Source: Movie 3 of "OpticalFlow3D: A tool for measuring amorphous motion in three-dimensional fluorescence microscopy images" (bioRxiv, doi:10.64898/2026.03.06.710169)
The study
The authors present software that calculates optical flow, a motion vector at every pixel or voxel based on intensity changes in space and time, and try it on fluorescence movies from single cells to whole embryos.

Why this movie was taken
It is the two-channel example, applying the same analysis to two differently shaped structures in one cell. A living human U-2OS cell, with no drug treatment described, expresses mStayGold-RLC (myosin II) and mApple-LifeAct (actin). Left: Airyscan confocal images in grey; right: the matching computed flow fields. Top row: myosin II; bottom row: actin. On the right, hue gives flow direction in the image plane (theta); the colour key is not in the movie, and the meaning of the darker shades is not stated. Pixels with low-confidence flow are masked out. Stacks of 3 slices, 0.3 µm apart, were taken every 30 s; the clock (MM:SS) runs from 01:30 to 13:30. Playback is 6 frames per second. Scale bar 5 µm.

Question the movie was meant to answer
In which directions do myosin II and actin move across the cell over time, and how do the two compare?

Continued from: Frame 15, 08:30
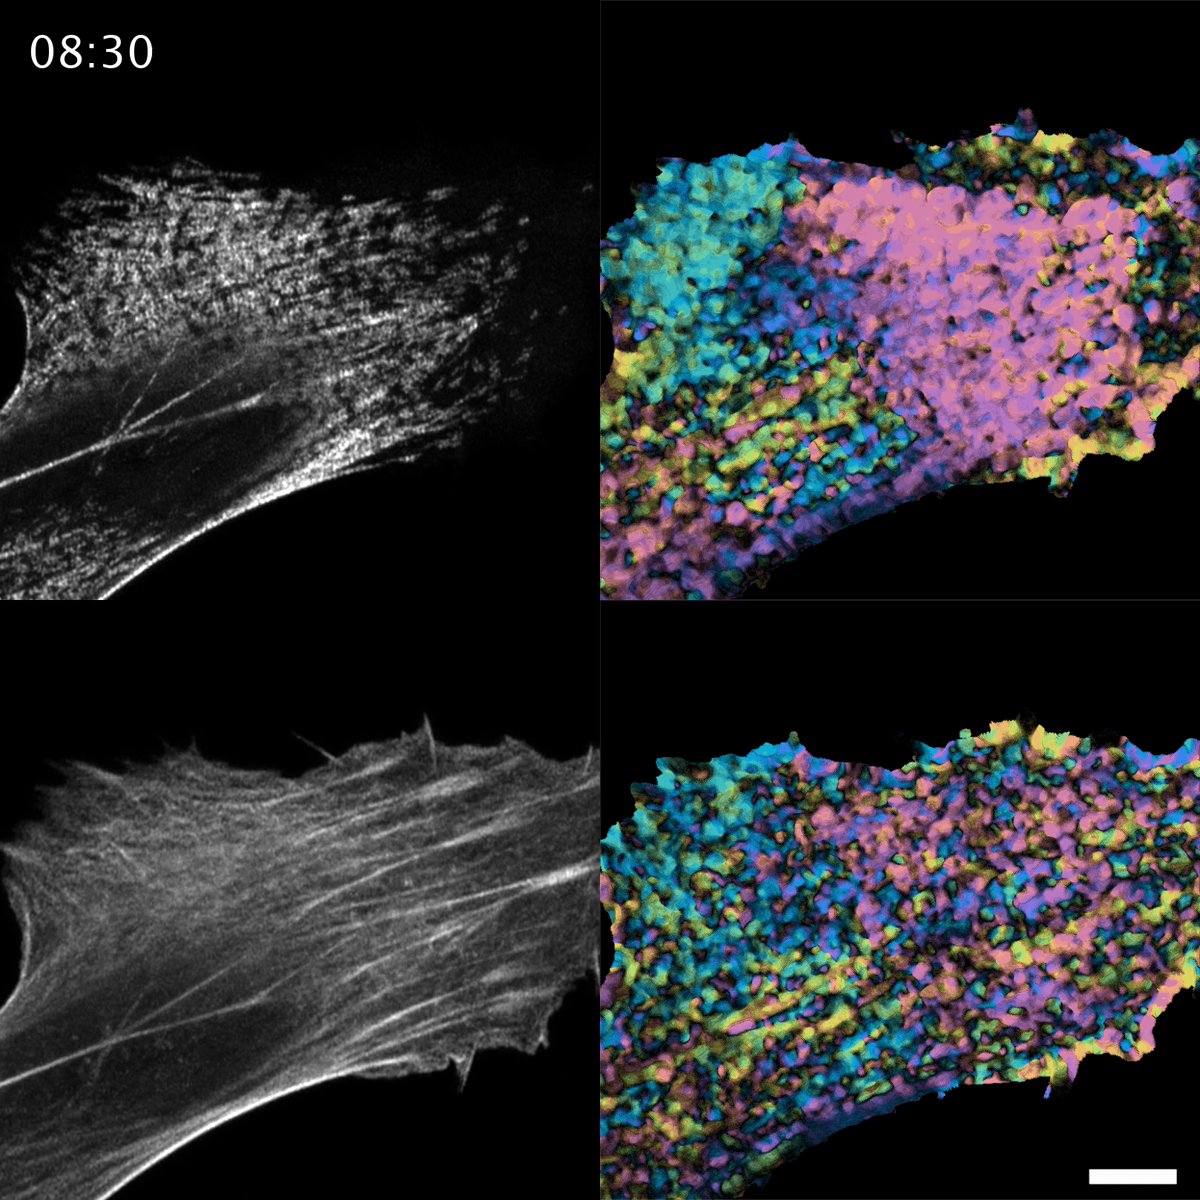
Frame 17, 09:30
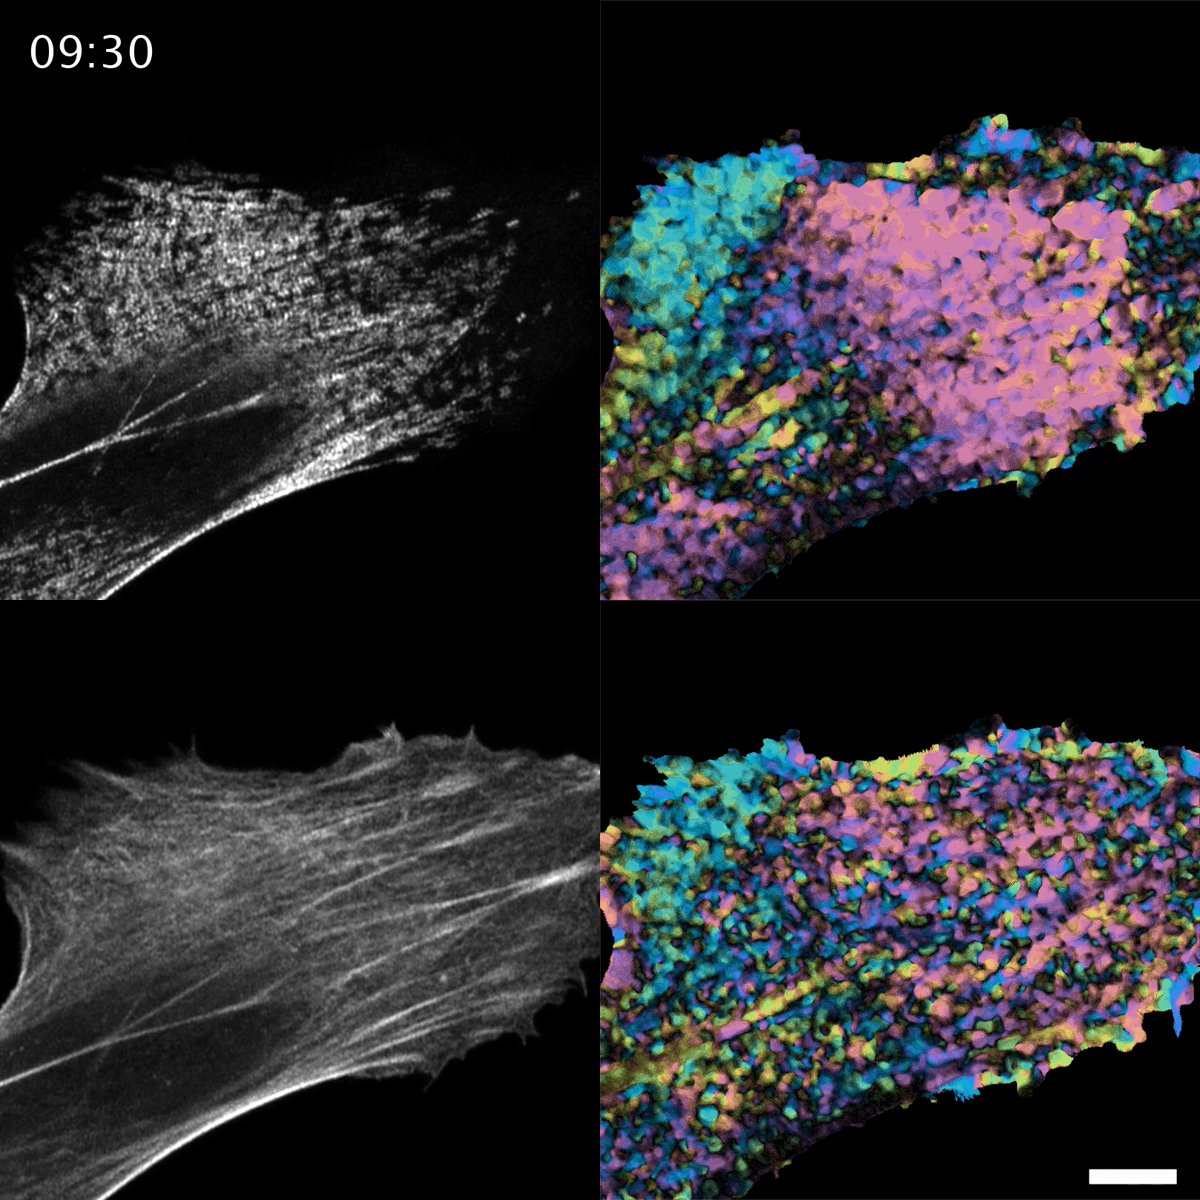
Myosin II filaments are being carried inward from the ruffled margin. The few isolated RLC puncta in the actin-rich zone travel roughly 1 µm toward the cell body over this minute, and some brighten, perhaps as filament stacks grow. The large right-hand domain moves the same way at about 0.5 µm/min, faster than the roughly 0.3 µm/min seen around 03:00, and actin beside it flows in the same direction. The opposing left domain loses coherence near the dim zone.

At the upper margin, the recently advancing stretch stalls and partly reverses, while the neighbouring notch, farther from the ruffled end, fills outward with actin. The active zone thus shifts along the edge, supporting protrusion that passes sideways. On the lower right, the long projection keeps sliding toward the concave edge while a second one stays nearly in place, perhaps held by an adhesion.

The concave cable keeps flowing outward until 09:00, then loses coherence, probably having reached a new balance. Meanwhile motors between it and the dim zone adopt a direction close to the right-hand domain's. The thin strand keeps moving toward the upper margin in both channels, so it continues to separate from the straight bundle.

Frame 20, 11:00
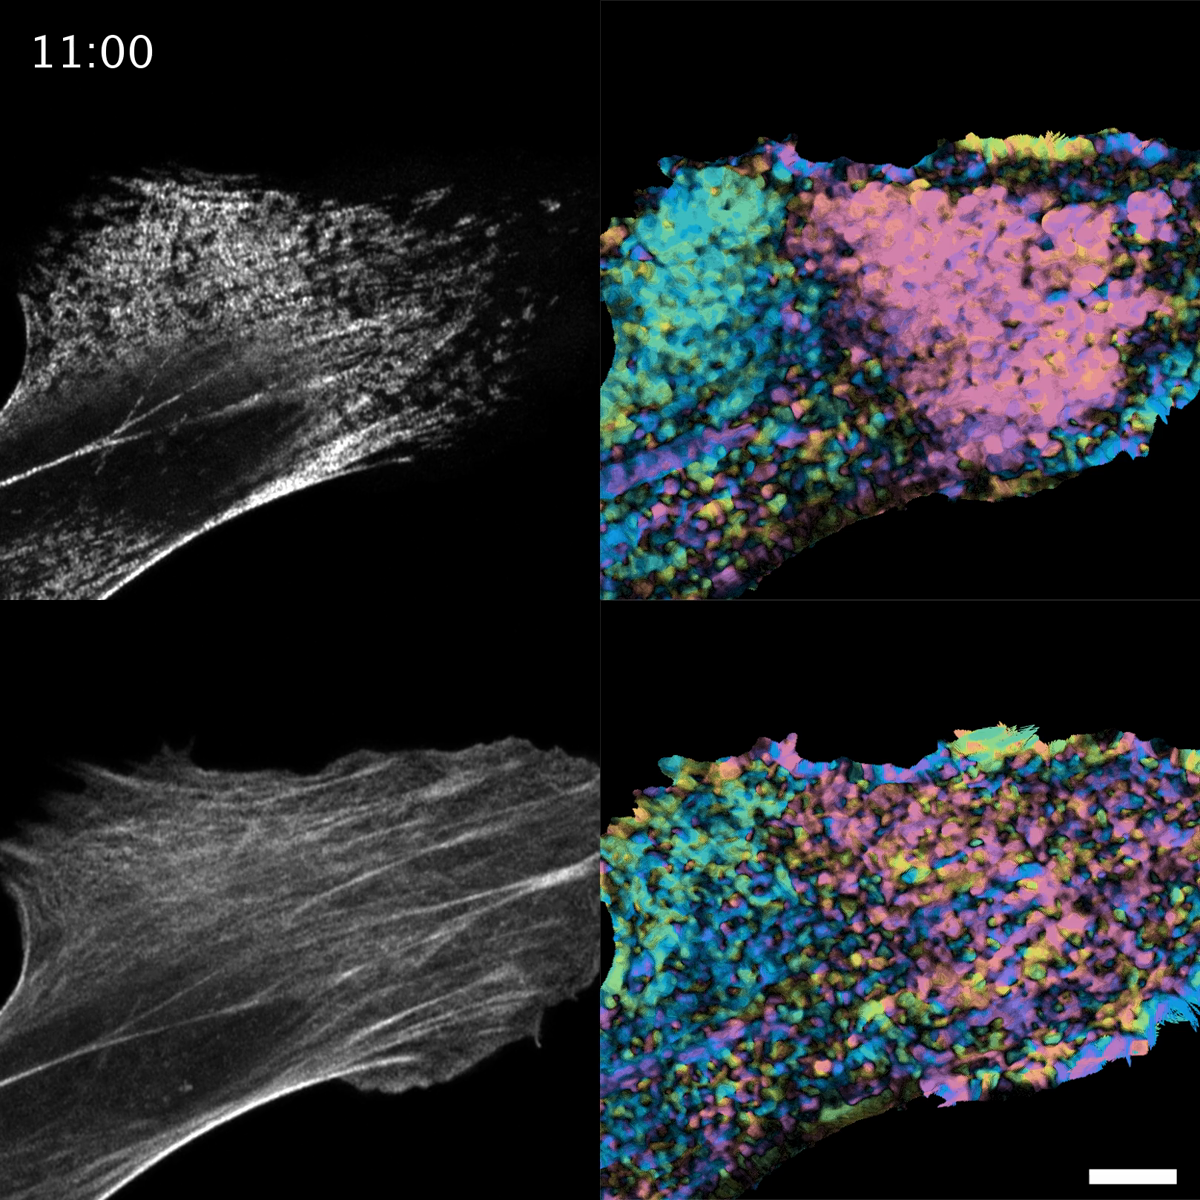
The cell keeps feeding new myosin II filaments inward while its margins trade phases again. The most isolated RLC cluster in the ruffled zone moves about 1.2–1.4 µm toward the cell body in 90 s, much the same pace as before, and roughly doubles its signal, probably by adding filaments to its stack. The flow around it again shares the right-hand domain's hue. The opposing left domain regains uniform flow down to the dim zone, so convergence spans more of the lamella; actin follows this only in fragments.

The lower right margin replaces its ragged points with smooth actin lobes reaching about 1 µm farther, with very little RLC, consistent with renewed sheet-like assembly. The spiky upper protrusion instead folds into a bright ruffle and withdraws, then partly turns outward by 11:00, while the neighbouring notch flips to retraction. Sideways passage of protrusion is therefore not steady.

The undivided part of the straight bundle turns toward the concave edge in both channels but barely shifts, suggesting small tension changes in a shared cable. Its limb beyond the fork has thinned to a broken line of RLC, with little actin left, so load may be passing to the branch.

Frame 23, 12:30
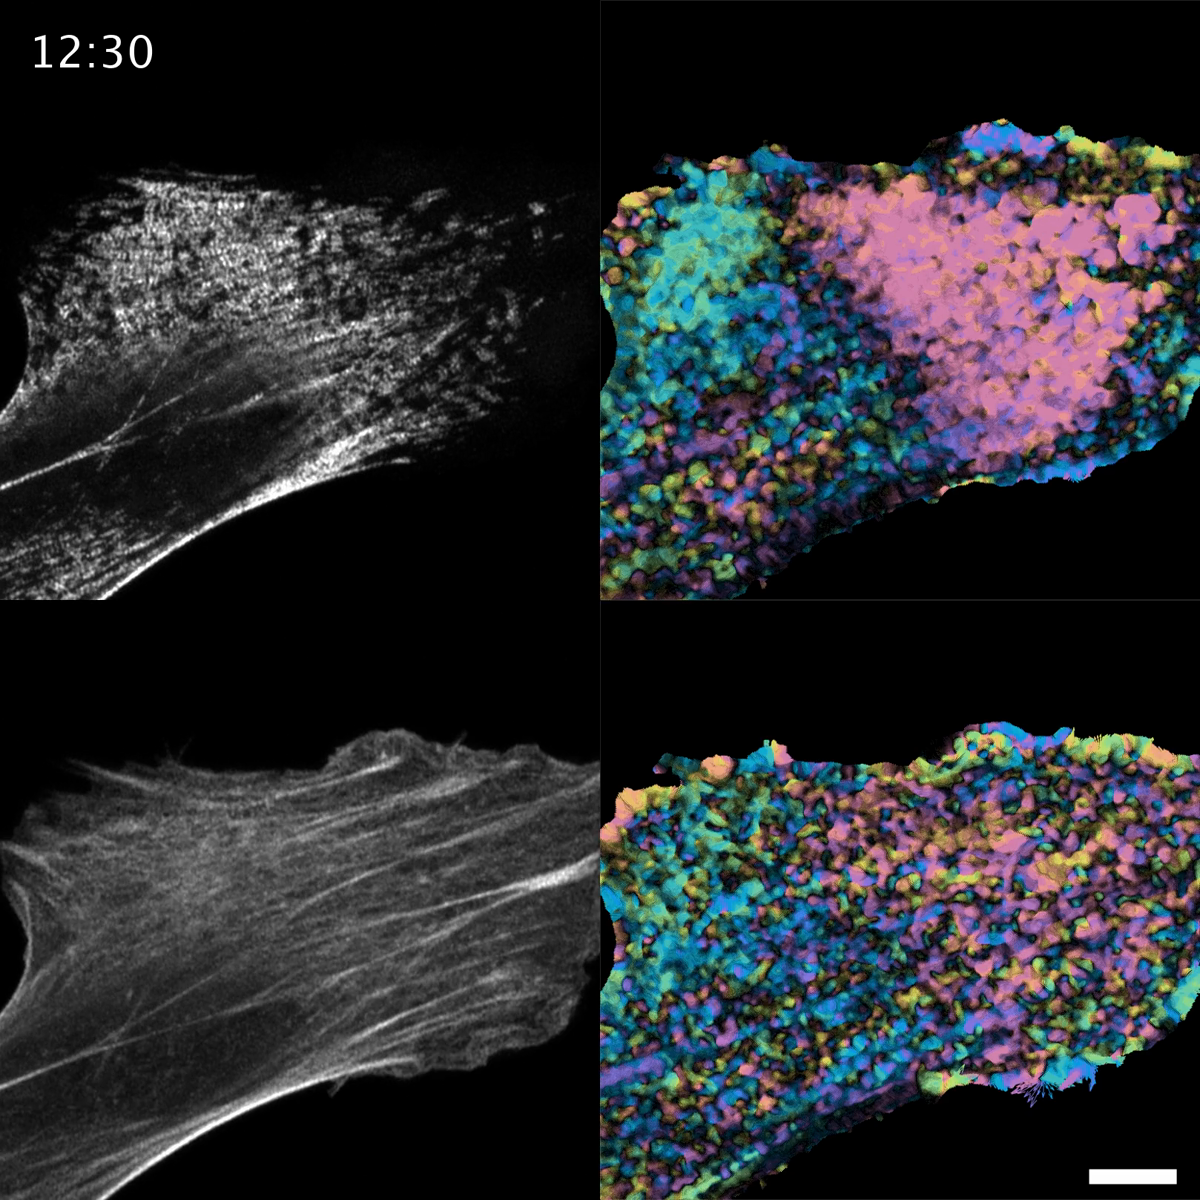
The cell keeps contracting its lamella, but the two sides are no longer equally steady. The large right-hand myosin II domain holds its inward flow throughout, at about 0.4 µm/min, while the left domain shrinks by about a third from 11:00. Near the dim zone its motors slow and turn partly toward the concave edge, perhaps because local tension changes direction; motors farther from the dim zone still converge. Actin still shows this split only in fragments. RLC clusters remain in the ruffled zone, and the outermost has crept inward by about 0.7 µm.

The straight bundle moves toward the concave edge in both channels until 12:00, then loses coherence, more so in myosin II.

At the upper right, an actin-rich sheet advances about 1–1.5 µm by 12:00, then folds into a ruffle whose rim turns inward. The lower right lobes retract from 11:30, leaving a pointed tip that slides along the margin toward the concave edge, then partly turn outward by 12:30. The upper left margin also gains a small actin sheet. RLC stays sparse in these sheets, so actin assembly probably drives their extension.

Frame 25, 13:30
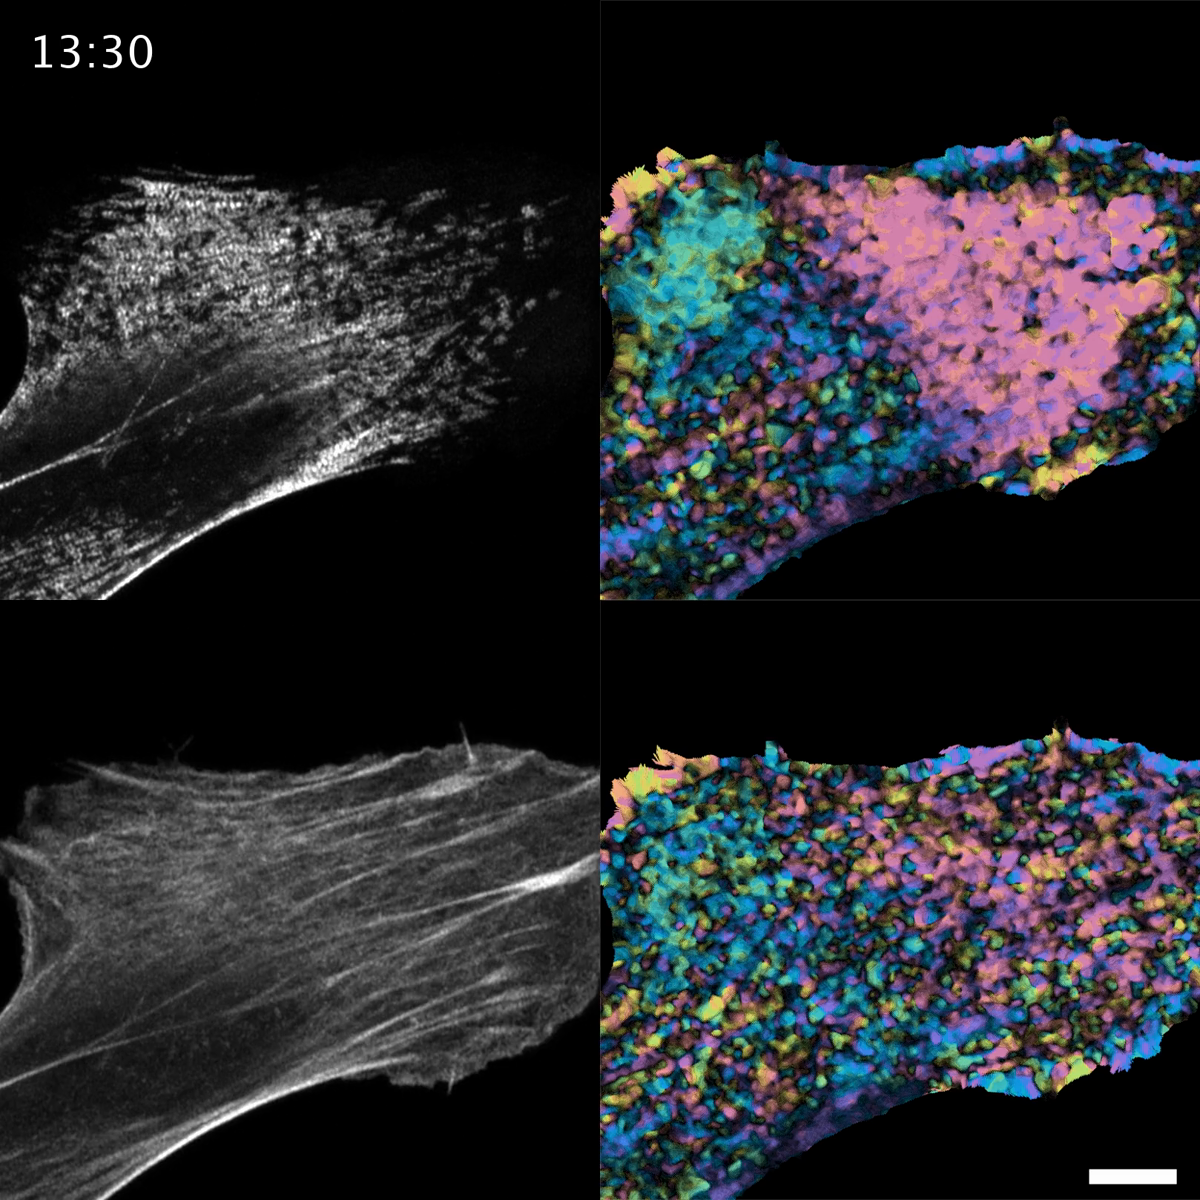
The cell ends the movie with motors still converging across its lamella while actin-rich margins keep cycling. The right-hand myosin II domain holds its inward flow, and the outermost RLC cluster in the ruffled zone creeps about 0.6 µm inward. The left domain does not recover: it shrinks further toward the upper left, and flow between it and the dim zone stays mixed and angled toward the concave edge. Actin keeps this split in fragments.

The concave cable regains one shared direction in both channels by 13:30, though it barely shifts. The straight bundle and its branch now stand up to about 2 µm apart, and the bundle's limb beyond the fork is faint in both channels.

At the upper right, the ruffle withdraws about 1 µm and leaves a thin actin spike. The lower right margin advances, then partly turns inward by 13:30, while the upper left sheet keeps extending.

Overall, myosin II and actin share the same direction when their motion is averaged over a few micrometres. RLC-poor margins follow their own faster cycles. Actin's fine-scale fragments may reflect tracking limits, filament turnover or real local independence.

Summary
This U-2OS cell pulls its contractile lamella together from both sides while its actin-rich margins extend and retract. From 01:30 to 13:30, myosin II on the ruffled side flows inward, at about 0.3 µm/min early and 0.5 µm/min around 09:30, while motors on the opposite side move toward it at 0.15–0.2 µm/min. The line where the flows meet shifts about 3–4 µm away from the ruffled end by 05:30, then stays within about 2 µm. The ruffled-side domain is steady; the opposite one waxes and wanes, being broad at 11:00 and smallest at 13:30.

RLC clusters appear in the ruffled zone repeatedly, from about 03:30 and again around 08:00, move inward at up to 1 µm/min and brighten, probably as filament stacks enlarge before joining the lamella. The straight bundle shifts about 0.35 µm by 04:30, then splits from its branch while its limb beyond the fork fades.

RLC-poor margins change phase over one to a few minutes. The lower right extends by 07:00, retracts by 08:30, advances by 11:00 and retracts again from 11:30, so actin assembly probably drives its extensions. Pointed actin projections slide along this edge at up to about 2 µm/min.

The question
The movie answers it well at the scale of a few micrometres. Myosin II forms two opposing domains that converge across the lamella (clear at 04:30, 08:30 and 11:00). Although the colour key is missing, motion measured in the RLC and LifeAct images themselves gives the same directions as the flow maps.

Actin follows the same split: averaged over about 3 µm, the two directions typically differ by less than 10°, their meeting lines lie within about 1 µm, and their speeds are similar, though actin often reads somewhat slower on the ruffled side. There the fixed outlines of actin bundles make sliding along them hard to detect.

At finer scale, actin breaks into fragments, and departures from the shared flow barely correlate between channels. Real local independence, filament turnover and tracking noise could all explain this, so it stays unresolved. At the margins, actin reverses repeatedly where motors are sparse, and myosin flow there is less trustworthy.

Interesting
1. The straight bundle unzips from its branch: the fork gap widens by roughly 0.1 µm/min in both channels, and the bundle's limb beyond the fork loses most of its RLC and actin, while lamellar RLC is unchanged and bleaching explains only part of the actin loss. Load may pass to the branch as the limb disassembles, but it may have left focus. Confidence is high for the splitting, moderate for disassembly. Thin myosin-bearing bundles beneath the nucleus are known in U2OS cells (PMC7877910). Thicker stacks plus laser cutting of each limb, with recoil measured, would test this.

2. Isolated RLC clusters appear several micrometres ahead of the lamella and gain signal as they move inward (03:30–07:00 and 08:30–13:30). They may seed new filament stacks. Confidence is high for movement, moderate for growth, since entry into focus or merging could add signal. Faster imaging with intensity tracking, with and without ROCK inhibition, would separate these.

3. Actin bundles reaching into the ruffled end carry almost no RLC, and the thickest becomes about two to three times brighter along part of its outer length by 13:30, after bleaching is allowed for, while its bright outer part stays in place. They resemble dorsal stress fibers, which lack myosin II and elongate from adhesions (PMC4714978), although joining of a neighbouring bundle could contribute. Confidence is moderate. A paxillin marker and photoactivated actin would show whether they elongate there.

